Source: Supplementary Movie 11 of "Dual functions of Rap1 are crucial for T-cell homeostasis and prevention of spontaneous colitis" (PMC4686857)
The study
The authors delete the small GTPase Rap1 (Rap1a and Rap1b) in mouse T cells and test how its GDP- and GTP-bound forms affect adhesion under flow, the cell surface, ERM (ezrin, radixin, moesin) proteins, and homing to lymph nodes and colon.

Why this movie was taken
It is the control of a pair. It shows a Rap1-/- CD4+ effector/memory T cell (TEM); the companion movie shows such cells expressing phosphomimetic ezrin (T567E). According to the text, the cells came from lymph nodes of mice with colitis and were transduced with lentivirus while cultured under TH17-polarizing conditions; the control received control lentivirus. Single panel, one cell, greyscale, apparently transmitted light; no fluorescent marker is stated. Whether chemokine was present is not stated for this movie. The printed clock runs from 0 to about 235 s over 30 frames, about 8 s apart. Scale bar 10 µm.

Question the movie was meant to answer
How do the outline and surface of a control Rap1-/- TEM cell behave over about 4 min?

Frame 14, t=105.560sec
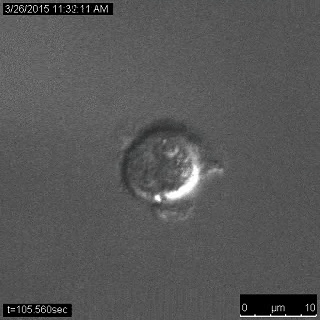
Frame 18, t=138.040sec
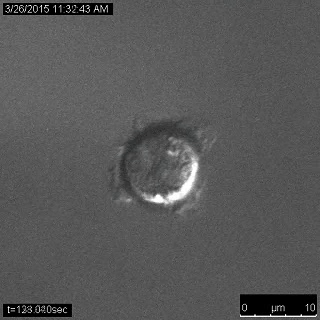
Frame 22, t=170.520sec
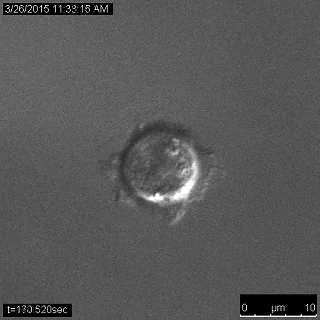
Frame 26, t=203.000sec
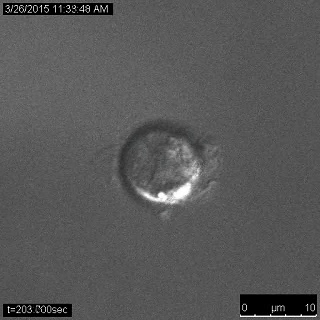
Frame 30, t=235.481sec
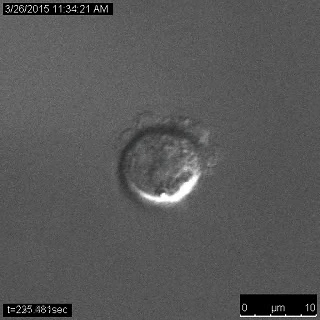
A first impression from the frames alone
The main protrusive zone appears to travel in one direction around about half the perimeter, like a slow lateral wave. Seen in frames: the most prominent protrusion is the long-lived lobe at 105 s. Activity is on the adjoining stretch of margin by 138 to 170 s, on the next flank by 187 to 211 s, and on the flank beyond by 227 to 235 s. Each step goes the same way round. The notes describe shifts and splitting, but not this ordered sequence of about half a turn in roughly 130 s. With a body about 10.5 µm across, that is of order 0.1 µm/s along the margin. Established knowledge: lateral actin or WAVE waves occur at the edges of leukocytes and other cells. Inference: an excitable Rac-WAVE-actin wave could keep displacing the front and so prevent polarity. Counter-evidence: one daughter of the split fold slides backwards, and other flanks flare independently, so unrelated ruffles could look like a sequence.

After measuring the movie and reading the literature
Cell fold drifts briefly sideways; no circling wave
In the one mouse T cell filmed, one thin fold slid partway around the edge and then broke up, but other folds arose elsewhere and some moved the other way, so a wave circling the cell is not established.

This is one cell in one movie, with no marker and 8 s sampling; no second control cell, faster movie or actin reporter was available, so the cause cannot be tested.

The cell stays round and carries thin, angular folds on most sides. The question is whether the main fold site travels one way round about half the edge from 105 to 235 s.

Part of this is seen. One lobe at the bottom slides counter-clockwise on screen, from about -100 degrees in frame 9 to -45 in frame 19 (visible), roughly 0.08 µm/s and unevenly. It then breaks up. A sheet on the right drifts a little the same way in frames 25 to 27. The cell interior turns only about 5 degrees during the lobe drift, but about 12 degrees the same way in frames 24 to 30, so late movement may be partly rotation.

The step to one travelling zone is not supported. The strongest site lies within 25 degrees of the proposed path in 7 of 17 frames by texture and 5 of 17 by reach, and in none of frames 14 to 18 (peak lists). A left-hand patch is strongest in several middle frames. The right flanks were active before the supposed arrival. The tracked bottom-right fold moves backward by 25 to 30 degrees, and only 2 of 9 tracks move clearly counter-clockwise in either measure. Directional correlation in frames 14 to 30 shows no bias, though the measure detects an imposed rotation.

Several results go the other way. A ridge at 7 degrees per frame gives p of 0.003 and 0.020 if started at frame 9, though 0.12 to 0.13 in the stated window and 0.32 and 0.075 once the null may choose its window. One reach-based direction test stays at 0.008. The texture peak lies on the path in 6 of the last 7 frames. My implanted patches ran along much the same route, so they overstate sensitivity. I therefore leave about 12 to 15% for a masked wave. Rac-WAVE control and loss of polarity are untested.

None of three other movies shows a bias, but two cells hardly protrude and the third was hard to outline.

The paper treats the movie as blebbing; Fig. 6e gives only the share of blebbing cells. Nearest known is lateral travel of protrusions in Dictyostelium; a review covers other cells, and sheets spawning sheets are known in neutrophil-like cells. 'Not real' here refers to the half-turn wave; the single drifting fold is real and of a familiar kind.

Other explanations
1) A real lateral excitable wave travelling CCW, masked by other ruffles: about 15%. For: lobe drift, f9-30 ridge, reach p=0.008. Against: gap at f22-23, backward fold, window-corrected p=0.32 and 0.075, 0 of 5 frames on path at f14-18. Rac/WAVE cause and 'prevents polarity' have no test here.
2) Fluid swirl, folds flopping or crossing the focal plane, so travel is projection: about 10%. For: folds fan and fade, single plane. Against: left and right sites do not move together. Not separable at one plane.
3) Whole-cell rotation: about 5%, for the late part only. For: interior turns about 12 deg CCW in f24-30. Against: only about 5 deg in f9-19 against a 55 deg lobe drift.
4) Blebs, as the paper names them: a question of identity rather than of travel; the folds look thin and angular, unlike the round Rap1KD blebs, but no marker settles this.

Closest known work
Nearest opened: PMC3305346 (passages), Dictyostelium, protrusive activity and curvature peaks travel along the boundary, about 35 µm/min in non-adherent cells. Same: sideways travel of edge protrusions. Differs: species, front-to-back in migrating cells, roughly 7 times faster, many cells. Left as new: only that one fold on one Rap1-/- TEM cell drifts more slowly and breaks up.
PMC10332813 (opened, passages): review; lamellipodial protrusions may travel laterally along the membrane (citing Döbereiner 2006, Machacek 2006); Hem-1/actin waves in neutrophils (citing Weiner 2007). Primary papers not opened.
PMC5614560 (opened, passages): HL-60 free-standing lamellae spawning secondary sheets; similar planar protrusions on Jurkat T cells. Same morphology; differs in migrating cells and 3D imaging.
PMC5762918 (listing only): fast cortical protein waves in immune cells.
PMC4686857 (source): blebbing only.

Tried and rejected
Intensity-threshold body mask failed; first texture mask absorbed lobes; replaced by lower-envelope ellipse fit. Slow ridge scan gave no output, rerun vectorised. First Rap1KD kymograph segmented badly, redone, still rough. Frame-shuffled nulls were not relied on because they destroy persistence of still patches. The f9-30 p=0.003 was not taken as decisive because the window came from the peak list. Shifting the centre by 3 px kept the best line CCW but moved its window and angle. Bodily rotation and the lamp step were checked.

